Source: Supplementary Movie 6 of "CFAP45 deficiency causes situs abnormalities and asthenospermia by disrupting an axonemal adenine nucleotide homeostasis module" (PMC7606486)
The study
CFAP45 had been found earlier in the proteomes of human respiratory cilia and sperm. The authors study people with CFAP45 mutations and mice in which exon 3 of Cfap45 was deleted with CRISPR/Cas9, and ask what the protein does in motile cilia and sperm flagella.

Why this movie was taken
It films sperm from a Cfap45 -/- male; Supplementary Movie 5 is the companion from a Cfap45 +/- male. Sperm were released from the cauda epididymis into warm HTF medium, capacitated (37 °C, 5% CO2), diluted and placed in a counting chamber on a stage warmed to 37 °C. This is a single greyscale transmitted-light view with no fluorescent marker; each sperm has a head and a flagellum. A 20x lens was used for velocity and a 40x lens for flagella; which was used here is not stated. It was recorded at 200 frames per second and is played at 30, so it is slowed. The file has 150 frames, about 0.75 s of real time if every recorded frame was kept. No clock or scale bar is printed.

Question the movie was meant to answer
How do the flagella beat, and how do the sperm move, in a sample from a male without Cfap45?

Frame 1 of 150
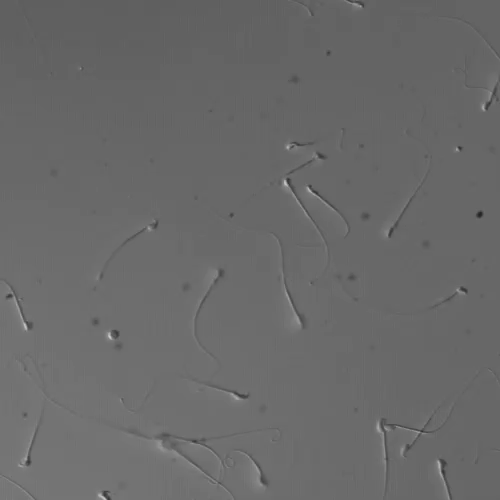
These are mouse sperm, each a hooked head driven by one long flagellum: a thicker, mitochondria-packed midpiece, then a tapering principal piece. Inside runs a 9+2 axoneme, where ATP-powered dyneins slide neighbouring doublet microtubules. Because the doublets are tethered, and dyneins are active on alternating sides, sliding becomes bends that normally travel from head to tip and push the cell forward. In normal sperm, capacitation raises bicarbonate, cAMP and calcium signalling, and many cells then make deeper, asymmetric, hyperactivated bends. Work on the algal counterpart places this protein inside the B-tubule of the doublets (PMC6408466), so its loss might weaken the doublets or alter how dyneins are fuelled or controlled, without removing the flagellum. The movie tests whether bends still form, travel and produce progress.

Here the Cfap45 -/- sperm have built full-length tails on recognisable heads. Most flagella hold one shallow arc, some an S-shape with a sharper distal bend, and a few curl tightly at the tip. Several thin distal tails are only partly resolved in this first, heavily compressed frame, so their shape is uncertain. A few cells are tangled together, which would hinder swimming whatever the genotype. One instant cannot separate a beating bend from a fixed one; the following frames must.

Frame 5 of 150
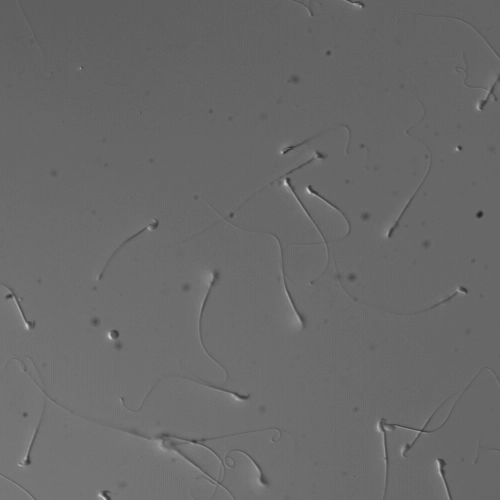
A minority of these Cfap45 -/- sperm are actively bending, while most axonemes produce no visible change over about 20 ms. In the central cell whose tail arcs to one side, the head swings toward the bulge of the arc as the arc shifts the other way and flattens, so the proximal bend is unwinding. In the upper central group, one cell's head and midpiece pivot together, and a head in the tangled pair near the edge also shifts sideways. Dynein-driven sliding therefore probably survives without CFAP45 in at least some cells, although no bend has yet clearly travelled to a tip.

The S-shaped, arched and tip-curled flagella around them hold their curvature. Mouse sperm typically beat at several to about 15 Hz, so 20 ms is only part of a cycle; these cells could be stalled, slow or pausing.

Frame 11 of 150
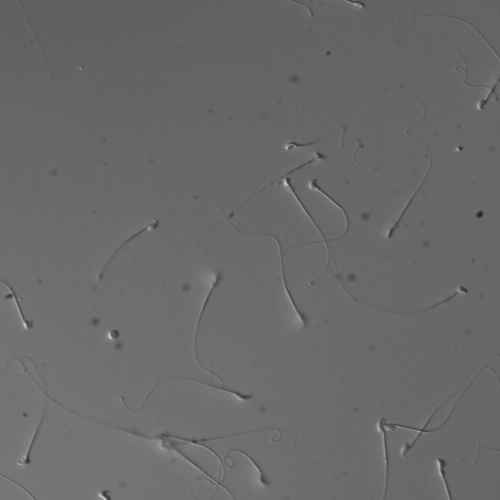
CFAP45-deficient axonemes can pass a bend toward the tip. Over about 30 ms, the central cell's arc moves out of its proximal tail and reforms as a sharper bend further along, while the midpiece straightens. That order fits dynein-driven sliding activating successive stretches of the flagellum. An older hook of the opposite sense already sits near the tip, and the thin end beyond it swings round, so this tail holds more than one generation of bends. It supports the earlier inference that the motors still work, although the main bend has not yet reached the tip.

In the upper group, one sperm swings its head and midpiece while its main bend stays nearly in place, so local bending is turning the cell more than sending a wave. Its neighbour's head presents a different face as its mid-tail drops out of focus and its distal tail shifts, probably because the cell is rolling.

The S-shaped central sperm's distal tail drifts sideways while the proximal curve persists. Most other tails remain still. This is too brief to judge progress or beat frequency, or to blame the genotype without the heterozygous comparison.

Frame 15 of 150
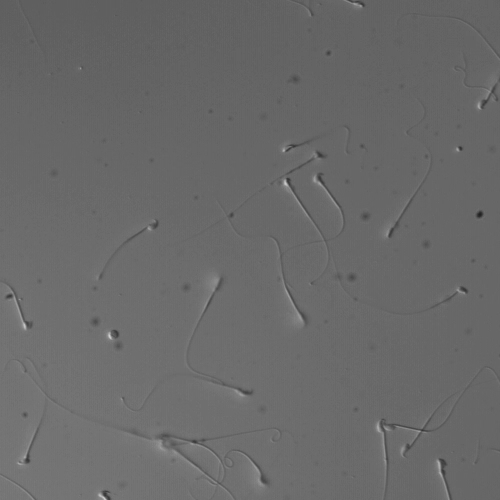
CFAP45-deficient flagella can keep propagating a bend: over another 20 ms, the central cell's main bend advances a short way toward the tip and tightens, while the midpiece behind it becomes nearly straight. Curvature is lost proximally as it builds distally, as expected if dynein activity continues to switch along the axoneme. The bend still has not reached the tip. Its distal tail now lies along a neighbour's midpiece, and that neighbour's head shifts slightly; contact or fluid drag could explain this without an active beat of its own.

In the upper group, one cell's head and midpiece keep swinging the same way, but its main bend hardly advances, so the head is turning more than the wave is travelling. The sperm above it is completing a whole beat: its head turns back, its hooked distal tail refocuses, and it nears the posture it held at frame 5. One cycle therefore takes roughly 10 frames, close to 20 Hz if no frames were dropped, so at least one axoneme without CFAP45 switches its motors fast, probably with an out-of-plane or rolling beat. Most other flagella still hold their shape, and no cell shows clear forward progress.

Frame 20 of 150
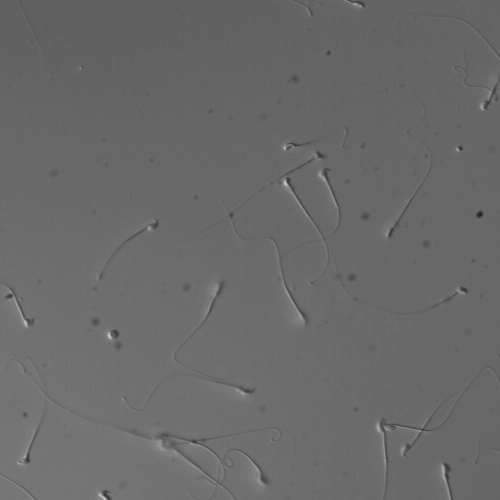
The most active CFAP45-deficient axoneme now starts a reverse bend: in the central cell, the nearly straight midpiece curves the opposite way while the existing principal bend sharpens and swings outward. This is what is expected when dynein activity switches to the opposing doublets near the base before the previous bend has run off the tip. The motor-switching step, as well as sliding, therefore probably survives in this cell. Its head is drawn slightly back toward the tail, so this phase of the stroke gives no forward gain.

In the upper group, the swinging sperm opens its main bend, its head and midpiece pivoting toward the outside of the curve. It looks more like unbending in place than a wave travelling tipward. The S-shaped cell's distal tail keeps drifting slowly with its head fixed. A cell near the lower edge and one of the tangled pair also swing their heads sideways, but most flagella still hold their shape over these 25 ms.

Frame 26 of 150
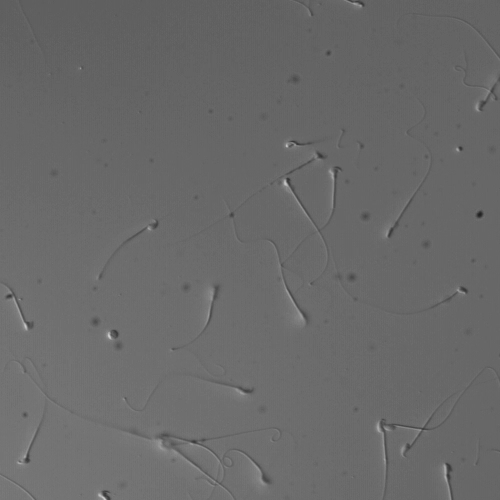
The reverse bend in the most active CFAP45-deficient sperm has grown into a full arc and begun to move tipward, which strengthens the case that dynein switching and bend propagation survive in this axoneme. Over 30 ms the central cell's midpiece and proximal principal piece bow to the side opposite the first bend, while its head swings the other way. The older bend is now a tight turn farther along, probably partly out of plane, and the thin tail beyond it still ends in the small hook that preceded both. Alternating bends of three generations thus share one flagellum, although none has been seen to leave the tip.

In the upper group, the swinging sperm's midpiece is now nearly straight, and its broad bend has shrunk to an angle at the midpiece's end, no nearer the tip. That is unbending in place, although a new turn forms far out where its tail crosses the S-shaped cell. In the tangle near the upper edge, one head pivots sideways; its own tail leaves the field, and the curled tail beneath it, probably another cell's, stays put. At the left edge a sperm rocks its head slightly about every 11 frames, near 18 Hz, a fast beat of tiny amplitude. Most other flagella remain still, and active beating is not yet producing clear forward progress.

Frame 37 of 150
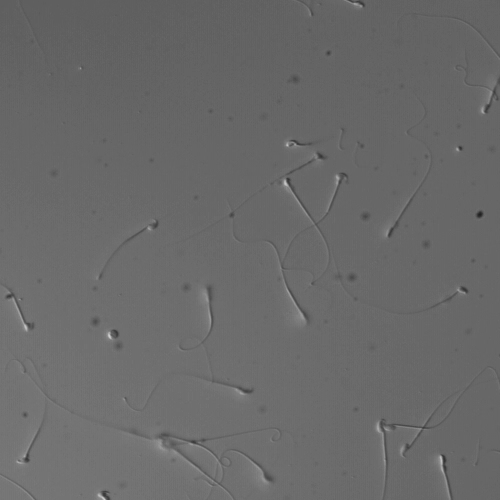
CFAP45-deficient axonemes are still producing alternating bends, but the bends turn the cells more than they carry them forward. In the central cell, the reverse bend moves tipward and deepens over about 55 ms, while its head and midpiece swing to straighten the proximal stretch. The older bend rounds out and the tail beyond it re-emerges across the neighbour's midpiece, so both bends survive together and the wave advances slowly.

The swinging sperm in the upper group now bows its proximal principal piece the opposite way, while its earlier bend stays as an angle near the end of the midpiece. Its head is drawn sideways and slightly back. Above it, the distal tail of the rolling sperm keeps swinging out and back every 9-11 frames, about 20 Hz, probably a fast, out-of-plane beat.

One head in the upper tangle swings out and back, evidence of reversal without progress. The lower-edge cell's head moves forward and sideways, but its tail is cut off, so swimming and yaw cannot be separated. Most other flagella stay still.

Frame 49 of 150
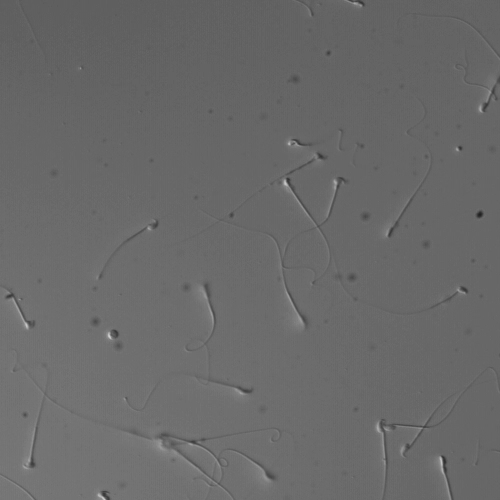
CFAP45-deficient flagella are beating in more cells than I had credited, still with little net travel. Over 60 ms, the S-shaped central sperm sends its sharp outer bend tipward until it leaves the visible end: between about frames 39 and 47 the tail straightens behind the moving bend, its tip swings widely, and the head barely moves. This is the first completed wave seen here, so slow drift was too weak a description, and distal dynein activity clearly propagates without CFAP45. The proximal curve opens a little in place as the wave leaves.

At the lower left, another sperm abruptly straightens its midpiece as its head pivots sideways and slightly forward. Its curled far tail begins to unfurl, leaving a rounded bend in mid-tail and a sharp fold beyond it. The tail it crosses keeps its line, so this is probably its own beat. The first active cell deepens its reverse bend while its tight older turn persists, again rotating more than advancing.

The fast-swinging tail segments belong to the nearly stationary sperm beside them, which keeps beating out of plane, possibly with its head attached to the glass. Several other flagella remain motionless.

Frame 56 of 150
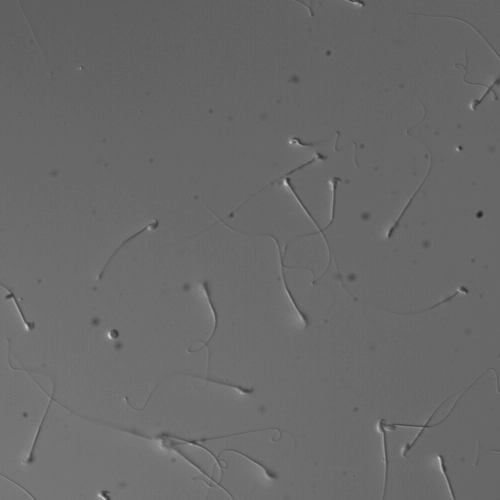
Distal stretches of CFAP45-deficient axonemes bend again after a wave has left, so the S-shaped sperm is starting another beat rather than recoiling passively. Over about 35 ms its far tail bows and its tip swings back, while its head and proximal curve stay almost still, though fluid drag could shape the thin tip.

The lower-left sperm rounds its mid-tail bend and opens the sharp fold beyond it, so curvature is running out toward its tip. The tail it crosses stays in line, so contact is unlikely to drive the change.

In the upper group, the swinging sperm's head and midpiece sweep sideways about an angle that hardly travels along the tail. In the upper tangle, a head pivots over a curled tail that does not follow and probably belongs to another cell. The first active cell keeps both opposed bends, changing little. The attached-looking sperm keeps its fast out-of-plane beat. Most others are still, and none clearly progresses.

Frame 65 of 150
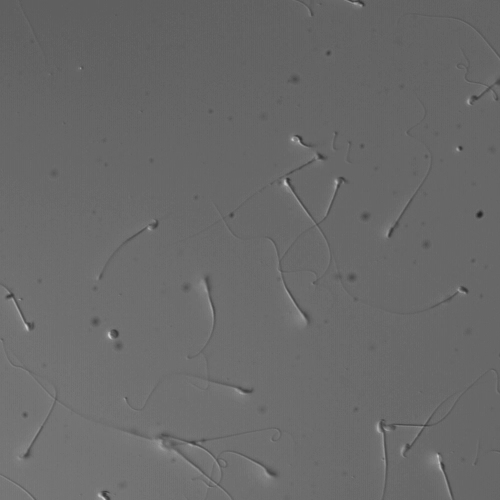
The most active CFAP45-deficient sperm turns a little of its beat into forward motion. Over about 45 ms, the central cell's tight older turn slides toward the tip and its loop closes up, while the reverse arc behind it lengthens and flattens. The head advances by less than its own length. This fits dynein-driven waves pushing against the fluid, but the gain could be reversed in the next half-beat.

In the upper group, the swinging sperm partly opens the angle at the end of its midpiece as the head sweeps outward. Its principal piece straightens, and curvature concentrates in a sharper turn farther along. Sliding is therefore redistributed tipward as well as turning the cell, a qualification to my emphasis on an almost stationary angle.

The S-shaped cell's far tail swings again with little head movement. The lower-left sperm opens its curve, but its head moves sideways and slightly back. Many flagella remain still, so beating remains uneven among these cells.

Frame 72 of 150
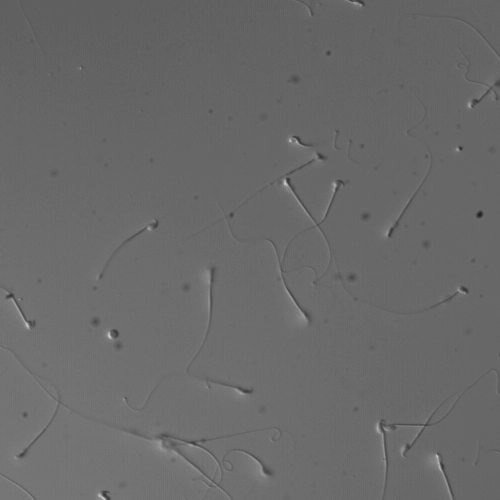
The most active CFAP45-deficient sperm keeps the forward gain from its last half-beat and adds slightly to it. Over about 35 ms, the central cell's midpiece and proximal tail straighten as its head edges forward, by about a head length or less. The tight turn slides further tipward, leaving a much shorter visible tail beyond it. This is the best evidence so far that this cell can carry a bend almost to the tip, although part of that tail may be out of focus.

A sperm beside the lower clump, which had slowly flattened its arc and swung its head outward, now deepens its proximal bend again while its curled tip opens, and its head is drawn back. That pattern fits an active, slow beat without progress. The lower-left sperm's head and midpiece swing outward as its own far tail straightens alongside the tail it crosses, which has kept its line. The S-shaped cell again moves mostly distally, and many flagella stay still. Bend propagation therefore survives, but strong, productive beating is uncommon here.

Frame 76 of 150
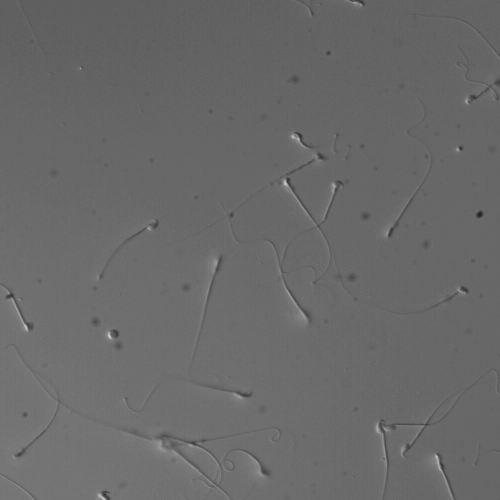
The most active CFAP45-deficient axoneme completes the straightening half of its stroke, and this power phase gives its clearest thrust yet. Over about 20 ms the central cell's shallow reverse arc disappears from the proximal tail, leaving midpiece and principal piece almost straight from head to fold, while the head moves roughly one head length, partly forward and partly sideways. The fold stays nearly fixed in the fluid as the cell moves ahead of it, so it lies slightly nearer the tip. The thin end beyond it sweeps from one side of the neighbour's midpiece to the other, and that neighbour's head shifts a little, so contact may be part of the stroke. Some of the tail I thought had shortened was probably hidden along that midpiece.

At the lower left, the beating sperm's far tail forms a hook at its end as its head swings sideways, consistent with a distal bend. The attached-looking sperm keeps its fast beat, and a head in the upper tangle pivots again. Most other flagella stay still.

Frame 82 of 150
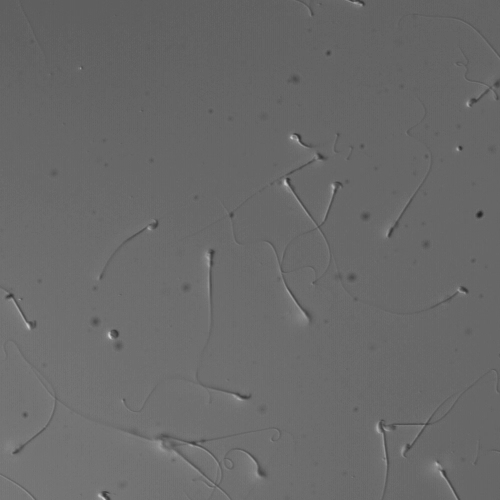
The most active CFAP45-deficient axoneme is now unwinding its oldest bend near the tip, the nearest it has come to finishing a full wave. Over 30 ms the central cell's fold opens and the thin end beyond it swings across the neighbour's midpiece to its far side. Meanwhile a shallow bow opposite to the fold shows in the principal piece, so the reverse arc I said had disappeared was probably only flattened, then deepened again farther along. Continued dynein switching would do this, though rubbing against the neighbour could also push the tip. The head moves less than its own length, mostly sideways, so the thrust was brief.

At the lower left, a far tail curls into a deeper hook while its head swings sideways, a distal bend without gain. The lower-edge sperm's head draws back, showing how its beat can give up earlier advance. Most other tails remain still.

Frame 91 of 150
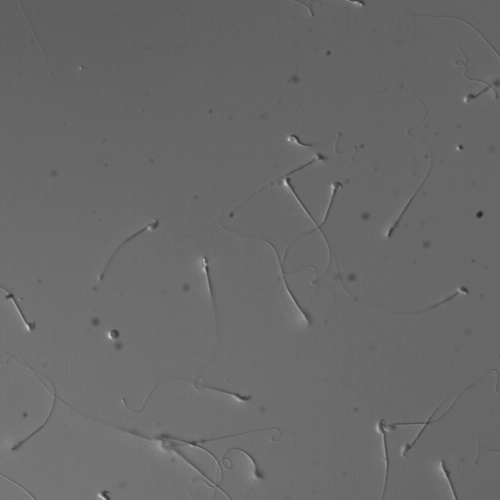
The most active CFAP45-deficient sperm has entered the opposite half-beat and gives back part of its advance. Over 45 ms the central cell's head swings sideways and backward by about its own length, while the principal piece bows more deeply to the side opposite the old fold. Its head outline narrows and its tail fades, so the cell is probably rolling and bending out of plane. The thin end has become a small loop over the neighbour's midpiece; the old fold was therefore probably tightened into the tip rather than unwound, though snagging on the neighbour could also curl it.

The S-shaped sperm begins another travelling wave like the one near frame 40: its sharp outer bend straightens and reappears nearer the tip, with the head almost fixed. Distal dynein activity can thus repeatedly pass curvature tipward without propulsion, perhaps because the head is stuck.

The lower-left sperm's distal hook shrinks as its tail swings. The upper tangle's head nods in a short rhythm of about 11-12 frames, near 17 Hz, on top of slower sweeps, so another axoneme switches quickly with little effect. The lower-edge head pivots again, and most other flagella stay still.

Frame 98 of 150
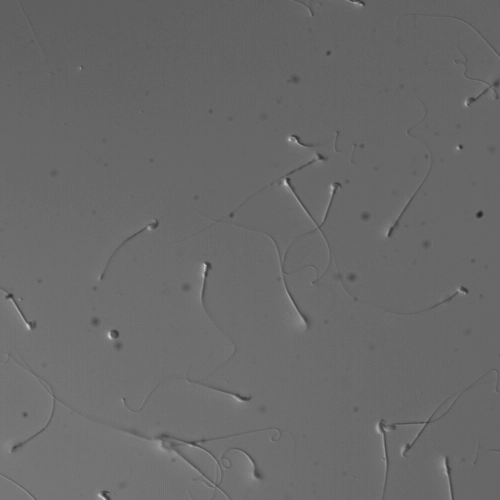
The most active CFAP45-deficient axoneme now switches dynein activity near its base a second time. Over about 35 ms the central cell's midpiece bows in the same sense as the very first bend. The opposite bow moves tipward and sharpens into an angle, and the small terminal loop disappears, either run off the tip or freed from the neighbour. The head edges backward and shows a broader, hooked outline, consistent with more rolling. The previous basal reversal was about 75 frames ago, so if that was one half-beat and no frames were dropped, this cell beats at only 1-2 Hz. That is below published rates for mouse sperm, about 9 Hz when activated and near 4 Hz when hyperactivated (PMC4354980). Switching works, but slowly.

The S-shaped sperm carries its outer bend to the visible end of the tail, which straightens while the head stays fixed. This is its second completed wave, about 50 frames after the first, which already suggests a regular beat near 4 Hz. The lower-edge sperm pivots and edges forward.

Most other flagella remain still, so slow beating in one cell cannot speak for the whole sample.

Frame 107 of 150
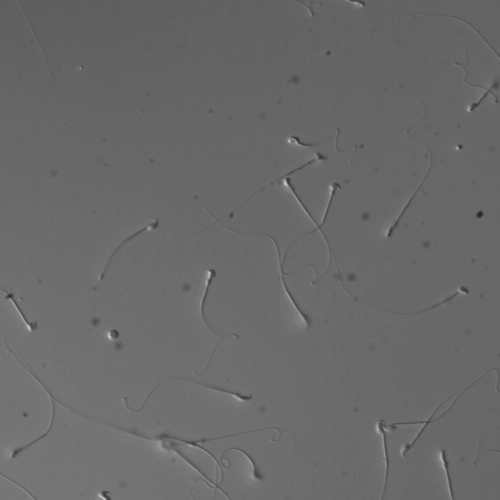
The most active CFAP45-deficient axoneme is deepening two opposed bends at once, so this phase of its stroke shortens the cell end to end instead of driving it forward. Over 45 ms the central cell's midpiece bow grows into a rounded arc and the older angle closes into a tight fold. Head and fold are drawn toward each other, and the head slips backward and sideways by less than its length. The thin end also pulls clear of the neighbour's midpiece, and that neighbour barely moves, so contact no longer explains the bending. The newer basal arc keeps growing after its switch, which fits the slow rhythm I estimated.

The S-shaped sperm sharpens its outer bend again and its far tail bows the other way, with the head still fixed: a new distal beat, not a single wave. The lower-left sperm swings its head sideways as a kink tightens near the end of its midpiece. The lower-edge sperm pivots and edges forward slightly. Most other flagella remain still.

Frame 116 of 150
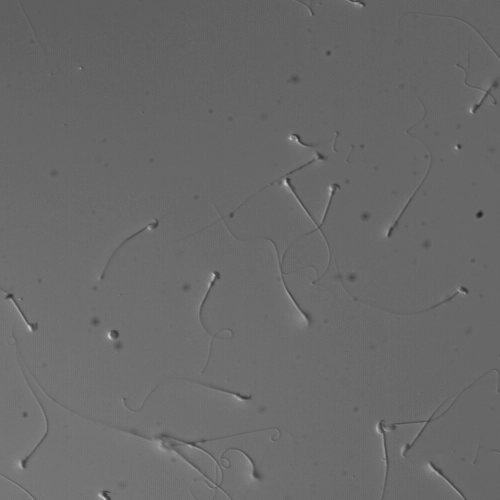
CFAP45-deficient axonemes keep reshaping their bends, but this phase yields turning and backward slip, not progress. Over 45 ms the central cell's basal arc deepens, and its tight fold widens into a rounded loop as the thin end swings across. Curvature is therefore spreading along the distal tail rather than running off the tip, while the head slips sideways and slightly back. The continuing basal arc agrees with the slow rhythm estimated earlier.

The lower-left sperm straightens the tail beyond its kink and swings its head by about a head length, but it keeps an angle at the end of the midpiece. Its middle tail peels away from the tail it crossed, so dynein within its own axoneme probably drives the motion, though the far ends still lie close together.

The lower-edge sperm pivots sharply and draws its head back, undoing its earlier advance. The S-shaped cell bows its far tail again with its head fixed. Most other flagella remain still.

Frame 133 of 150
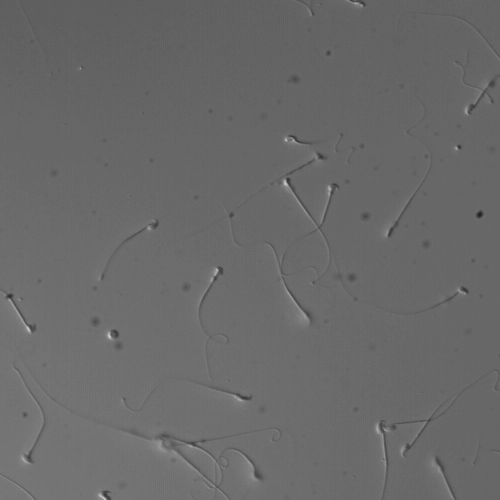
CFAP45-deficient axonemes still redistribute curvature, and the most active cell recovers only a sliver of the ground it lost. Over about 85 ms its head creeps forward and sideways by less than a head length, while its basal arc lengthens slightly and the thin end beyond its loop swings steadily across. The arc persists without a new reversal at the base, which is compatible with slow dynein switching, although the interval is too short to confirm 1-2 Hz.

The lower-left sperm swings its head sideways and is drawn back, while the angle at the end of its midpiece persists. A new opposite bend forms in its outer tail, which folds and recurls toward the other side, clear of the crossed tail, favouring an active beat without progress. The faint tip could belong to either cell.

The S-shaped sperm sharpens its outer bend and swings its far tail with its head nearly fixed. The lower-edge sperm pivots and edges forward again, so its gains and losses alternate. Most other flagella remain still.

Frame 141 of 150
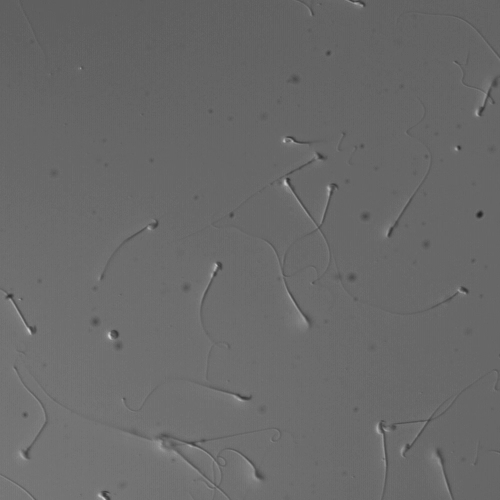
The S-shaped CFAP45-deficient sperm sends another bend along its distal axoneme, with its head almost fixed and its proximal curve opening slightly in place. Over about 40 ms its sharp outer bend leaves its old place and reforms nearer the tip as the tail behind it straightens, though the extreme tip is lost where it crosses a neighbour's tail. Matching waves ran near frames 40-47 and 90-97. If these are successive cycles and no frames were dropped, one cycle takes about 50 frames, so this tail beats regularly at roughly 4 Hz, and the 1-2 Hz estimate for the other cell should not stand for the sample.

The most active cell flattens its basal arc, and its terminal loop shrinks and shifts tipward as the head advances less than its length. That is a weak power phase, probably bend propagation pushing on fluid.

The upper tangle's head swings by about its own length across a curled tail that stays put and is probably another cell's. The lower-edge sperm edges forward again. Most others remain still.

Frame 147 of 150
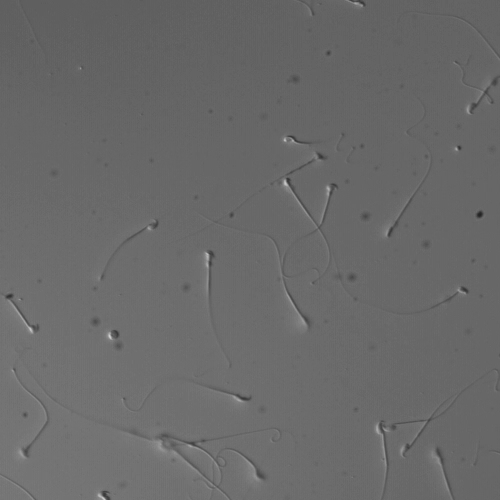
The most active CFAP45-deficient sperm turns the end of its half-beat into a clear thrust. Over about 30 ms its basal arc straightens almost completely, while the head accelerates through about a head length, forward and sideways in similar measure. The terminal loop becomes a tight fold close to the tip, with only a faint end doubled back beyond it, as expected if dynein-driven curvature is being passed tipward while the straightening tail pushes on fluid. A similar straightening, from the opposite arc, came near frame 76. Two such half-beats about 70 frames apart independently support roughly 1-2 Hz for this cell, if no frames were dropped. Between them the cell held its loop nearly still for long stretches, so its stroke is a slow hold followed by a quick release.

The S-shaped sperm unfolds its distal bend, so its end now extends beyond the neighbour's tail with the head still fixed. This probably completes the wave I lost at that crossing.

The upper tangle's head pivots again. Most others remain still, so productive thrust stays rare and intermittent here.

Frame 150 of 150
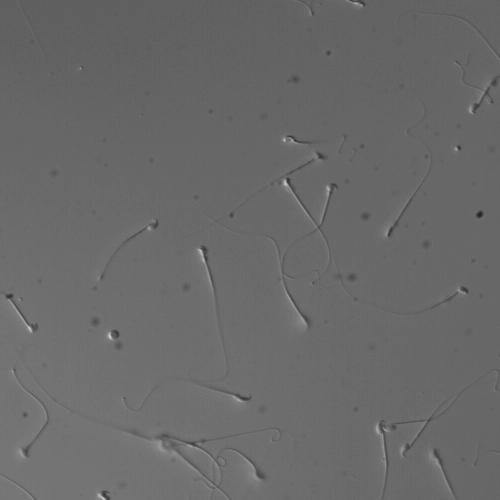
The most active CFAP45-deficient sperm ends the movie turning from its power phase into the next reversal. Over about 15 ms the last of the central cell's basal arc disappears and a very shallow bow begins on the opposite side, probably as dynein activity switches for a third time. Earlier switches near frames 20 and 98 make one cycle about 130 frames, or roughly 1.5 Hz if no frames were dropped. Its head swings sideways with only a small forward gain, while the tight fold near the tip opens into a wider turn and the thin end meets the neighbour's midpiece, where contact could help unfold it.

The attached-looking sperm keeps its fast beat, the lower-edge head pivots slightly back, and most flagella stay still. In this sample, motor switching and bend propagation work without CFAP45, in a few cells at nearly 20 Hz, but the fast beats are small and large bends are slow or rarely productive. Adhesion, entanglement or cell death could immobilise some cells, so blaming the mutation needs the heterozygous comparison.

